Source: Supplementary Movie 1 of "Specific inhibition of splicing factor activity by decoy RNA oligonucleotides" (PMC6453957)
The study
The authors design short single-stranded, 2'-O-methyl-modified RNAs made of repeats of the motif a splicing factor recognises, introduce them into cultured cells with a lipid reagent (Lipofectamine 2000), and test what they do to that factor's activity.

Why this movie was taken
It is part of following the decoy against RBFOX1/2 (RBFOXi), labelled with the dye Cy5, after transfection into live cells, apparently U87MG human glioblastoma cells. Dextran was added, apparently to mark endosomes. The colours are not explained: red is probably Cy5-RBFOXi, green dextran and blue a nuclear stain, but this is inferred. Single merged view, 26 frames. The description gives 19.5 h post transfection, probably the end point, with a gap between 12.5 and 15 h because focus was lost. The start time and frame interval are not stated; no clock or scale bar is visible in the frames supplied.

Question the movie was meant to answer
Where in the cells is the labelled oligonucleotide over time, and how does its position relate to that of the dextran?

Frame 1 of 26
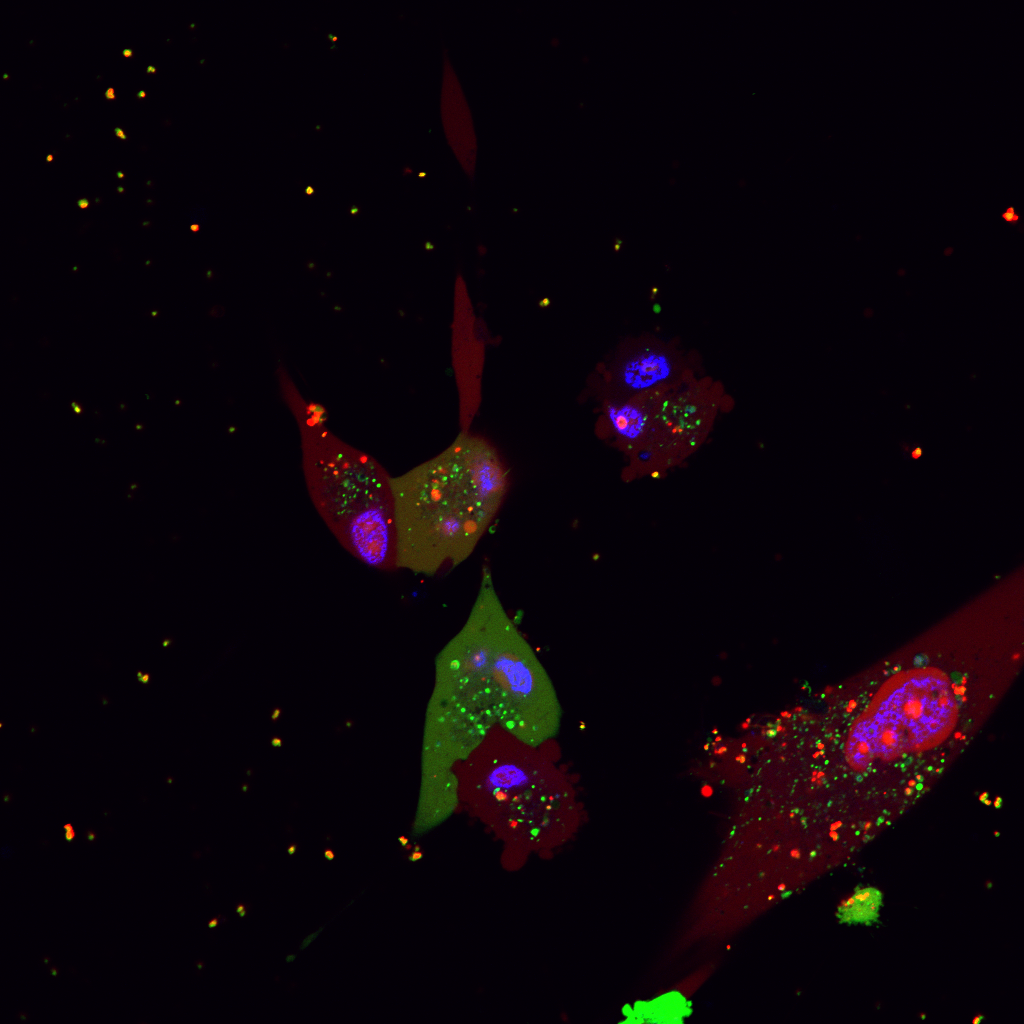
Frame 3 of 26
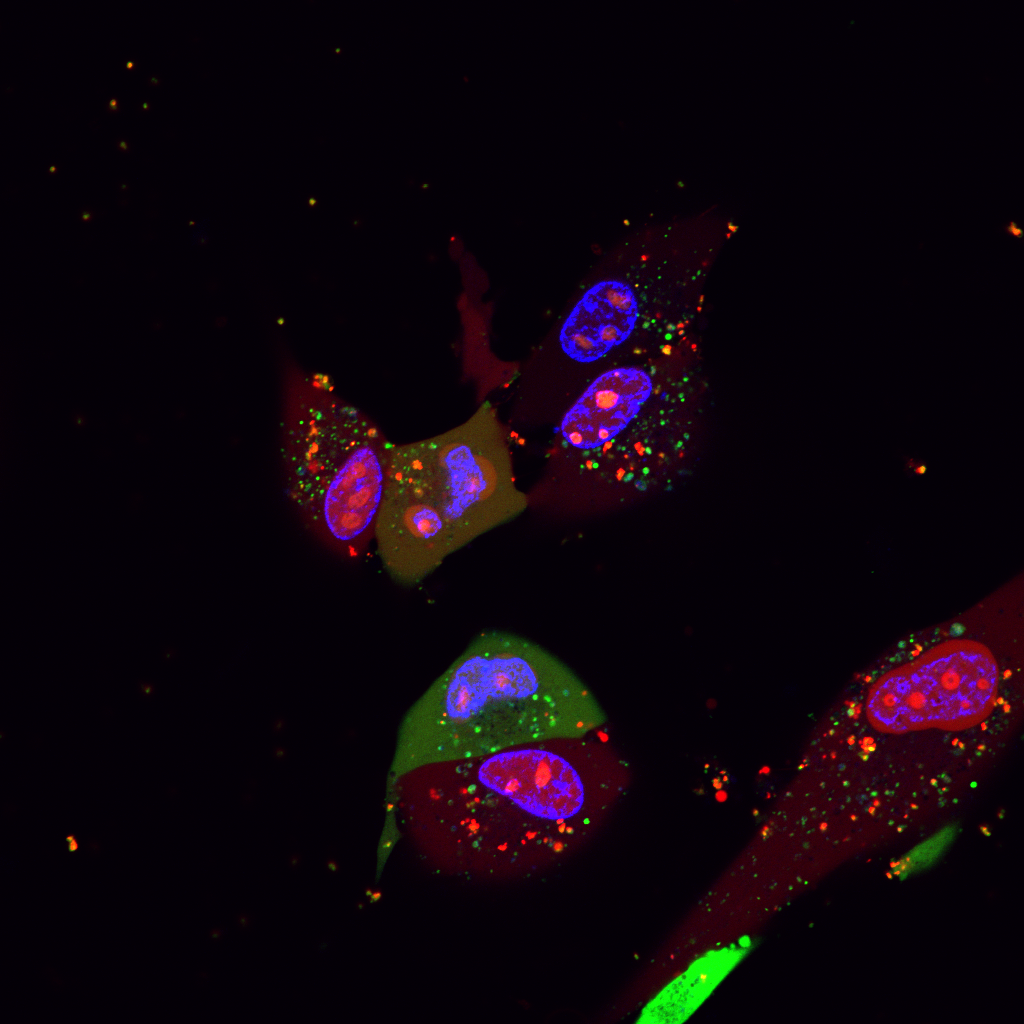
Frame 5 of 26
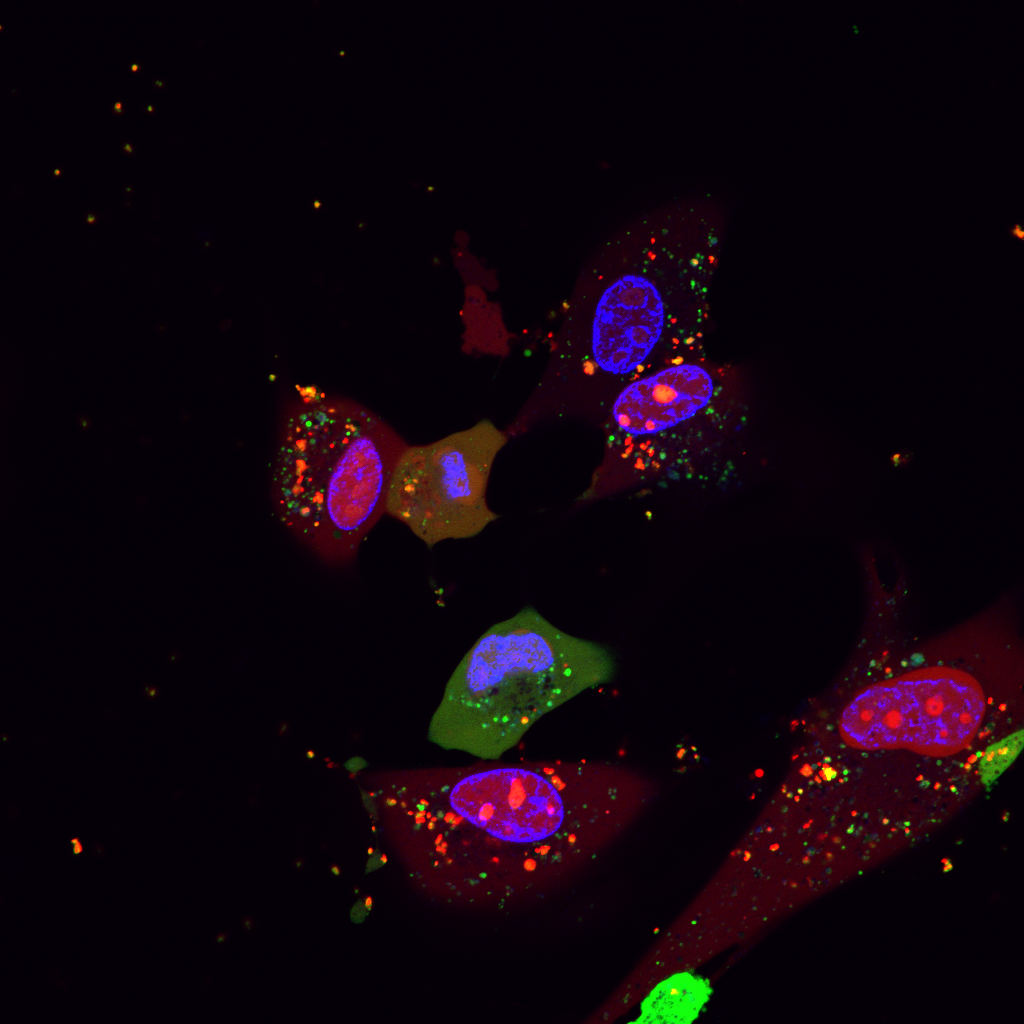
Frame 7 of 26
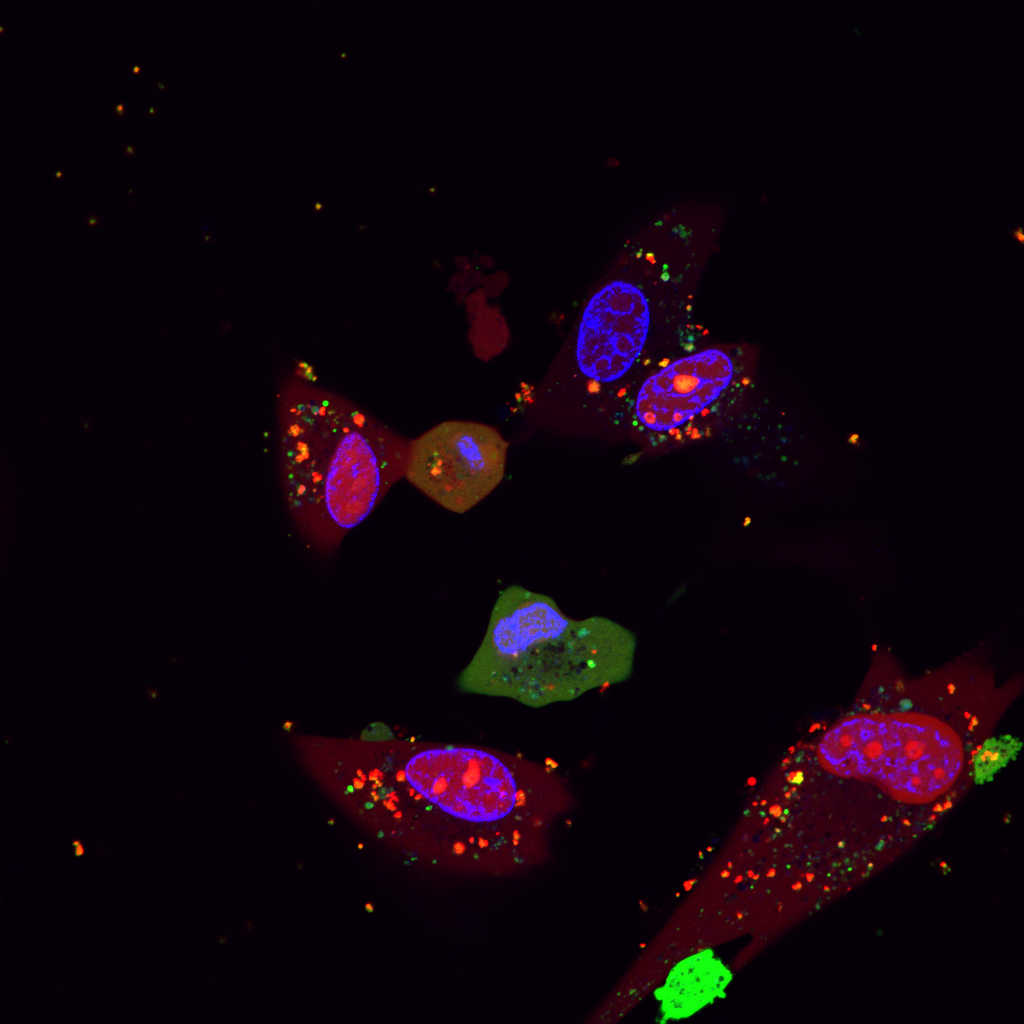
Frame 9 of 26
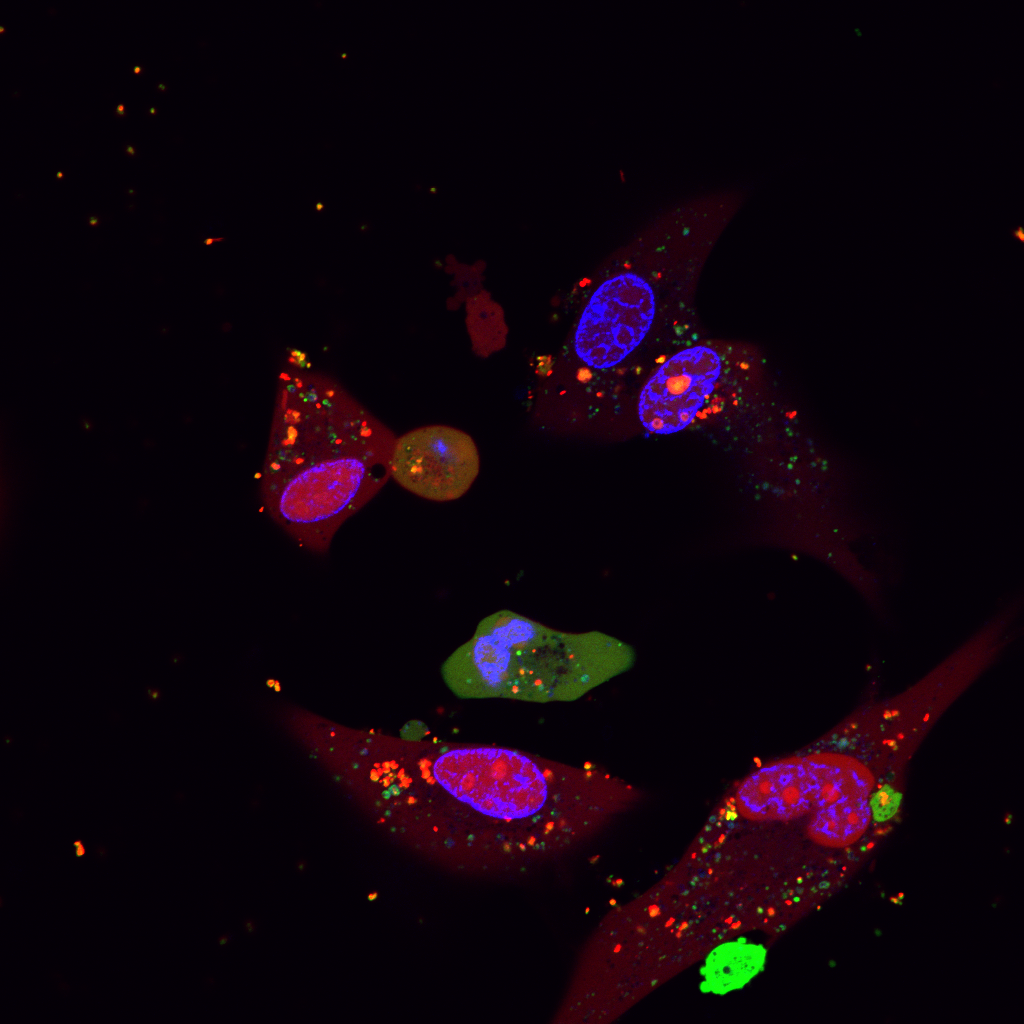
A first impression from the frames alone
The two dextran-filled cells have very different cytosolic Cy5-to-dextran ratios. Seen: one cell has substantial Cy5 and dextran together in its cytosol, whereas the other has much dextran and little Cy5. Both differ from their neighbours, which have diffuse Cy5 but vesicular dextran. The three states suggest that the cargoes are released separately. Inference: dextran may come from compartments holding little decoy, or enter through a transient plasma-membrane wound, while decoy leaves smaller or different vesicles. A notes measurement of slowly rising cytosolic Cy5 relative to dextran in both cells fits ongoing independent decoy release.

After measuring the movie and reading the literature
Two dextran-flooded cells differ in decoy-to-dextran ratio
In one movie, 2 cells are flooded with a dextran tracer that their 5 measured neighbours keep in vesicles, and their decoy-to-dextran ratios differ about threefold, but how the dextran got in was not filmed and the slow rise in ratio is not evidence of continuing decoy release.

The tests that would settle the route could not be run: there is no impermeant dye, galectin reporter, dextran-size series or death marker, and both cells are already filled in frame 1. One supporting measurement also failed to repeat in movie 2.

Dextran is taken up as fluid and normally stays in vesicles. In this movie 2 whole cells have it spread through cytosol and nucleus, while 5 of 5 measured neighbours do not through frame 14. The ratio of decoy to dextran differs between the two: 1.24 rising to 1.97 in A, 0.47 rising to 0.60 in B. Bleed-through is too small to produce this. 

B is not empty of decoy. At first it is at the low end (36, against 52, 44, 46 and 36 in neighbour groups); by frame 14 it equals two of four. Its nuclear decoy is low too, which favours a real if modest shortage. What chiefly sets B apart is much dextran.

Where did the dextran come from? In A and B the diffuse dextran per pixel is 8-26 times neighbours' vesicular dextran, and vesicles remain. Their nuclei are abnormal and both cells are lost. I favour a leaky or wounded plasma membrane for these two cells, at about 0.5. Against it, movie 2's filled cells have only about 1-5 times their own vesicular dextran, so rupture of part of their pool would suffice; some stay spread for many frames; and no dextran is visible in the medium here, so a wash must be assumed. The route, its timing, and whether damage came first remain untested.

The rising ratio does not show continuing independent release. Between frames 3 and 14 decoy signal rises in 4 of 4 neighbour groups (from frame 1, in 3 of 4), and 13 immobile deposits outside cells change by x1.45, between B's x1.28 and A's x1.59.

Movie 2 repeats dextran-filled cells with differing ratios, one near threshold; movie 3 has only faint late cases.

The paper pictures both cells in Supplementary Fig. 3B without comment and uses the movie only to argue that decoy does not co-localise with endosomes. The nearest paper opened, PMC7156650, already reports rare cytosolic dextran and mismatch between damaged vesicles and RNA cargo. What is left as new is the ratio difference in 2 cells: real, small, and of unknown cause.

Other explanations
(1) Rupture of dextran-rich, decoy-poor vesicles (first reader's main idea): about 0.25. For: movie 2 amounts allow it; RNA-free damaged vesicles are known (PMC12217163). Against in A and B: diffuse dextran far exceeds the visible vesicular pool and puncta persist; self-quenching or an earlier larger pool could rescue it. Needs a galectin test, not available.
(2) One shared entry event, ratios following dose: about 0.1. Against: 5 of 5 neighbours have cytosolic Cy5 with no diffuse dextran.
(3) Dextran leak as a late consequence of dying: about 0.12. For: 2 of 2 cells have abnormal nuclei and are lost. Against: still spread in frames 1-4; movie 2 survivors. Needs a death marker, not available.
(4) Bleed-through, autofluorescence or scaling: under 0.03 for the ratio difference within a frame, but signal loss and focus do affect the trend.

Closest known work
Nearest: PMC7156650 (passages opened): 10 kDa dextran stays vesicular in untreated cells, very few cells have cytosolic dextran; endosome-disrupting drugs raise it; mismatch between siRNA-containing and damaged vesicles limits release. Same: rare cytosolic dextran, cargo/damage mismatch. Left as new: only that 2 such cells after decoy lipofection differ about threefold in decoy-to-dextran ratio.
PMC12217163 (passages opened): damaged endosomes often lack RNA; release is partial. Differs: LNPs, galectin reporters, no decoy.
PMC8811815 (passages opened): mRNAs in separate lipoplexes give variable ratios per cell. Differs: expression readout, no fluid tracer.
PMC9968291, PMC4482072 (abstract openings only): live imaging of cytosolic siRNA; no dextran ratio in what was read.

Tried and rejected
Bleed-through as cause of the ratio difference: rejected. Rising ratio as release: not supported. First deposit tracking lost spots to drift and the first mass balance counted noise; both redone. The mass balance did not repeat with a large excess in movie 2; one movie 2 object at (203,701), diffuse 28 and puncta 37 per pixel, is probably a dense vesicle cluster mis-segmented as filled. My earlier statement that B matches its neighbours was too strong for the early frames and is corrected. Late in the movie diffuse green also creeps up in neighbours (L to 7, M to 4, Rr to 3 by frame 26), either bleed from rising Cy5 or slight leak; not resolved. Search for dextran entry during lipofection found nothing relevant.

